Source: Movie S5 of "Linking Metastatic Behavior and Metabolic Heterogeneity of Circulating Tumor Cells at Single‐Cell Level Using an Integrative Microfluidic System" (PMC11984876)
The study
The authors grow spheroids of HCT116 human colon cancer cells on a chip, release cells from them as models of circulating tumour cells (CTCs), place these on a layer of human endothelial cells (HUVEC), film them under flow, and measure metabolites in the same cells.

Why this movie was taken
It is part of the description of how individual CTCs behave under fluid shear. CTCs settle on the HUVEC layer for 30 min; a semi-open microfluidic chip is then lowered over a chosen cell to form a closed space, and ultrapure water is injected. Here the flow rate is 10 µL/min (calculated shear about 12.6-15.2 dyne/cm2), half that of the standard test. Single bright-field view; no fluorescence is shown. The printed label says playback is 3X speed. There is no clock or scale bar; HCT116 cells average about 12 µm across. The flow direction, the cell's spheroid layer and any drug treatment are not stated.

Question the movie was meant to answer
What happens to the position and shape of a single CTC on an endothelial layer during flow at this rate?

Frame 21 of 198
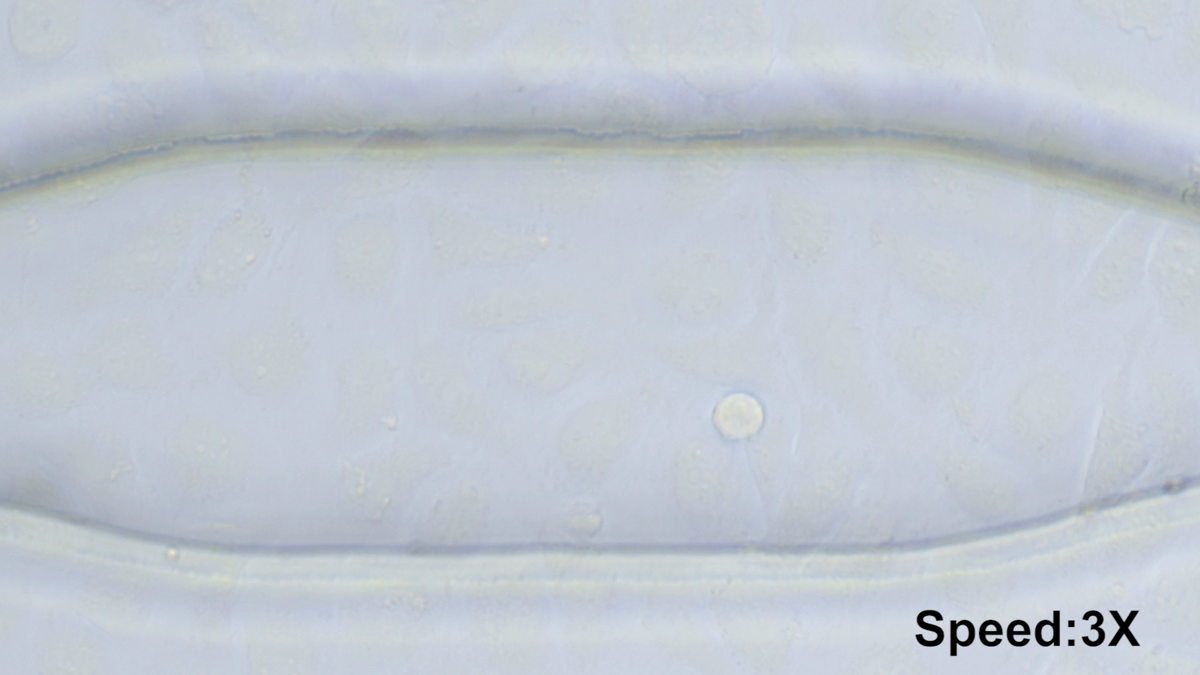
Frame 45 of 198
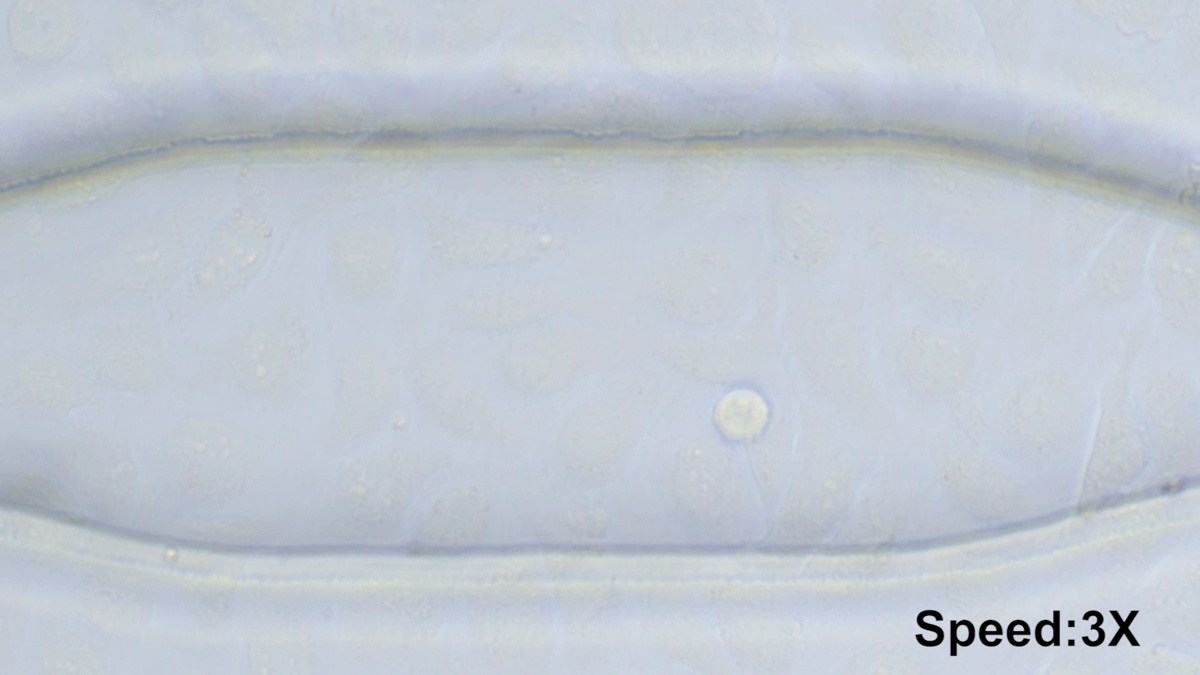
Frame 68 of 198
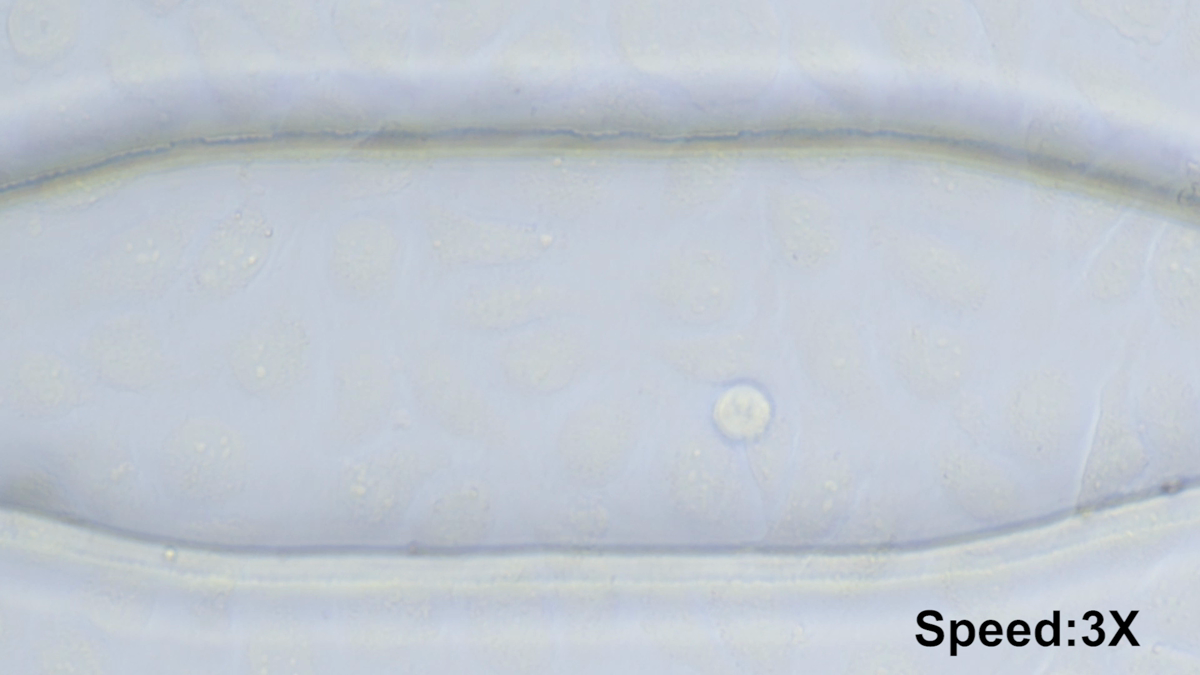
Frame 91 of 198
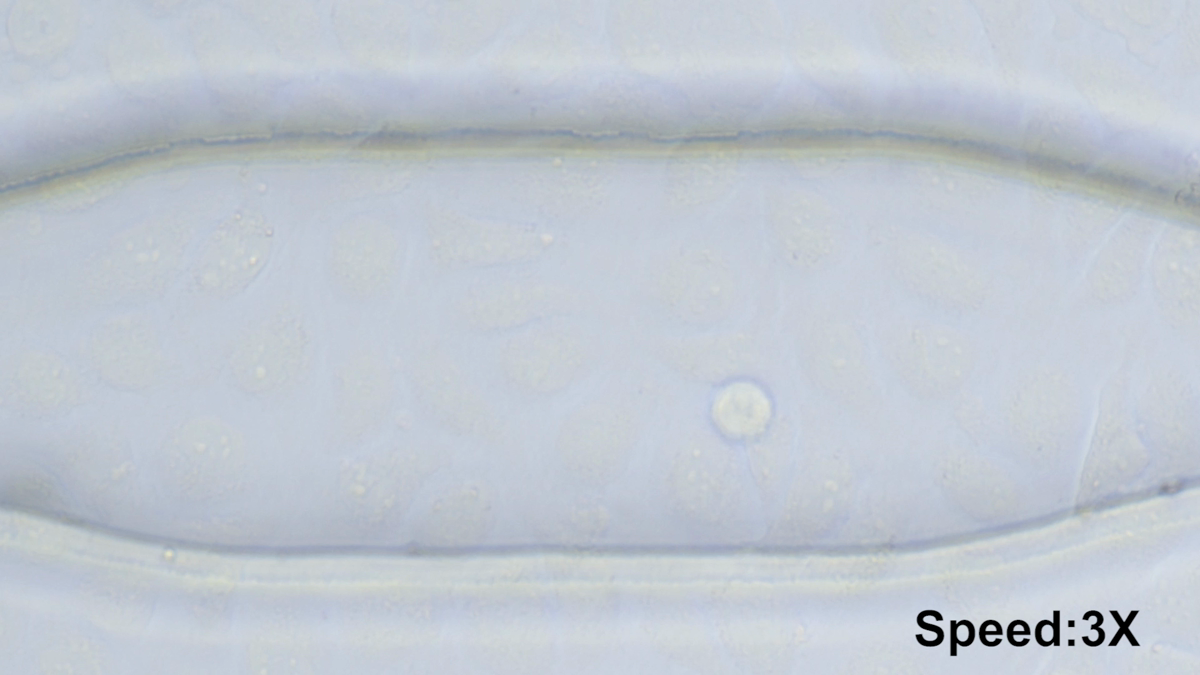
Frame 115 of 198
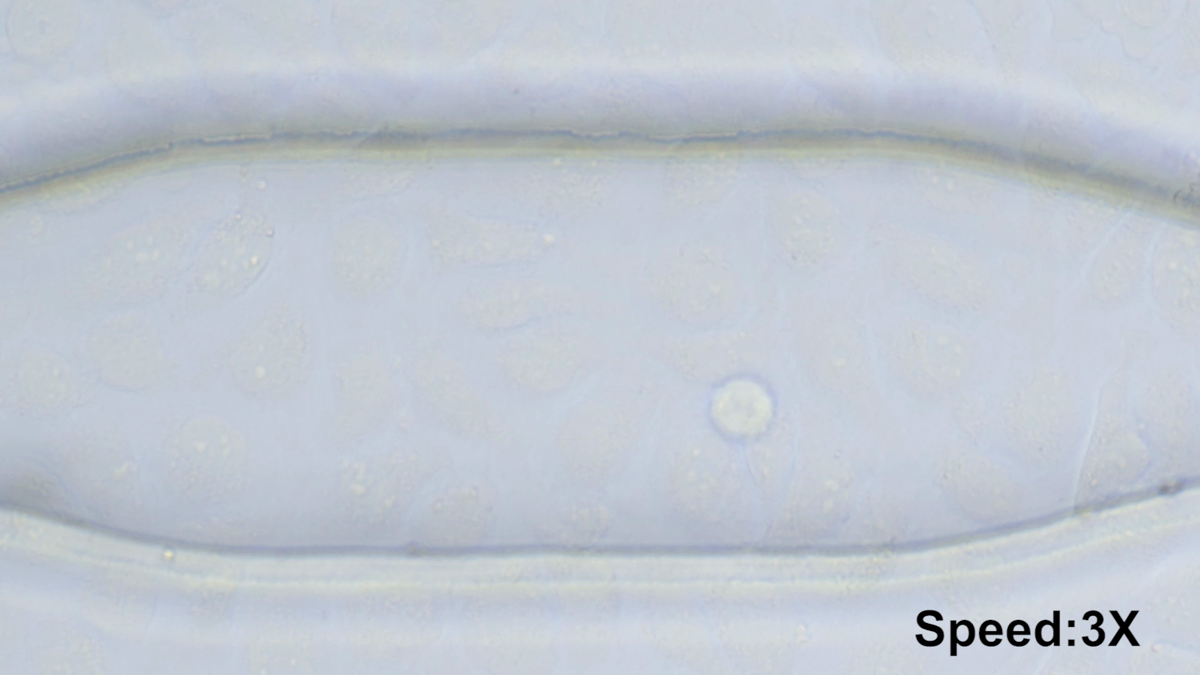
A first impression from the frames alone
Long, slow swelling with no volume recovery, blebbing or visible burst. Seen: the cell widens in every sampled interval, by about 29% by frame 139 and about 37% by the end, and stays round with a continuous rim. Derived, if it stays a sphere: about 2.5 times the volume and almost 1.9 times the surface area. Known: a bilayer stretches only a few percent before rupture, so an intact cell must draw on folds, microvilli or added membrane. Mammalian cells often shrink back after swelling, and none is seen here. Inference: the stream around the cell may be diluted medium rather than pure water, regulatory volume decrease may be slow or overwhelmed, or the cell may hold a large membrane reserve. The experiment is framed around shear, yet osmosis may be the larger visible effect and could alter adhesion and the metabolites measured later. Flattening and focus drift are not excluded.

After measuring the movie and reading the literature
Tumour cell swells in water flow
A tumour cell held on a vessel-lining layer grows about 37-40% wider in under a minute while ultrapure water is pumped over it, probably because it takes up water, although cell height was not measured so flattening by the flow, as the authors suggest, is not ruled out.

A tumour cell on endothelium is filmed as liquid flows over it. No file here contains the deciding tests, isotonic flow, still water or cell height, so cause below is inference.

The widening itself is real. Edge radius grows from 22.8 to 28.7 px by frame 139 and 31.3 px at the end, and the outer ring grows 30% and 40%. Neither falls in any 10-frame bin before the refocus. The left-side endothelium moves by less than a pixel. The refocus at frames 145-170 joins unevenly, and about 1 px of the late edge gain may be focus. No burst or large bleb is visible; small blebs cannot be excluded because that test failed its control.

Across five movies, 8 of 9 tumour-type cells widen, by 5-19% outside the main one. The exception is the bystander in Movie 1, watched for about 3 s.

The injected liquid is ultrapure water, so water uptake is the natural cause, and I put it at 80%. It fits the round outline, the widening of a cell lodged at the wall, and the delay of 0.6-2 s between first movement and widening in Movies 1 and 2. The comparison of flow rates is weak: by 18 s the cells at 10 and 20 µL/min had widened about equally (edge 17% against 17-19%), but at 6 s the one at 20 was ahead (6% against 8-12%). Fading contrast is not clean evidence, since it rises first in Movie 2, and endothelial patches disagree. Flattening by shear, the authors' reading, keeps about 15%.

The first reader's further surprises are not supported as unusual. The film lasts about 53 s (inferred). Glioblastoma cells swell for 2-3 min before any shrinkage and draw on folded membrane; CHO cells in distilled water gain about 240% in volume within 2 min. Failed recovery, a large reserve and diluted medium are all untested here.

The source paper reports the widening as "sustained deformation to nearly twice their original diameter" and links it to shear and deformability; the movie shows 1.4 times the diameter. Figures 1 and 3 and the graphical abstract were viewed. Figure S11, inside the Word file, could not be displayed. I found no osmotic explanation in the passages searched.

Swelling in water is known, nearest in PMC7750460. What remains is a caution for this assay: part of what is read as shear deformation is probably osmotic. Whether that alters adhesion times or metabolite readings is untested.

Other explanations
1) Shear-driven flattening or spreading at constant volume (authors' reading), about 15%, including a mixture where it dominates. For: the cell is pinned, height unknown, early widening faster at 20 µL/min, and motion precedes widening. Against: not doubled by double shear at 18 s; round outline; the wall-lodged cell also widens; height would have to fall to about 0.53 of the start (arithmetic).
2) Focus or halo change alone, about 3%. For: operator refocus, uneven join (about 1 px), chip-wall apparent shift. Against: edge and ring both grow before any refocus (+26%, +30% by frame 141) and in other movies.
3) Active spreading, about 2%. Against: seconds time scale and round outline.
4) Special membrane reserve or failed volume regulation: not tested and not needed.

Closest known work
Nearest: PMC7750460 (opened). CHO cells in distilled water gain on average 240% volume within 2 min; some form near-spherical 'cell-vesicles'; of 12 cells 58% plateau and 25% swell then shrink; calcein falls within the first minute. Same: water, rounding, size and time scale. Different: cell type, confocal volume, no flow, blebs and ruptures seen.
PMC5731883 (opened): gastric cancer cells in distilled water swell, then mean volume falls because they break up, within 5 min; true recovery in milder hypotonic solution. Cites colorectal work I did not open.
PMC3909012 (opened): glioblastoma lines survive 50 mOsm using folded membrane; swell in 2-3 min; one line then shrinks over 5-20 min in 100 mOsm sucrose.
PMC6600467 (opened): HCT116 VRAC knockouts; passages read cover growth and migration, not water swelling.
PMC11984876 (opened): source. Left as new: only the suggestion that the deformation in this assay is probably osmotic; two searches found no paper saying so.

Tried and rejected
Bleb residuals: control too weak. Endothelial patch growth: +8% control recovered at about +6 to +11%, but patches disagree. Osmometer fit for outside osmolarity: poor extrapolation. Contrast fading as proof of dilution: fails in Movies 1 and 2. My earlier claims that widening starts when the cell starts to move, and that the refocus joins smoothly, were wrong and are corrected. Flow-rate match: depends on clock start, kept as weak evidence. Movie 4 before its refocus: fit unreliable. Volume recovery: film too short.

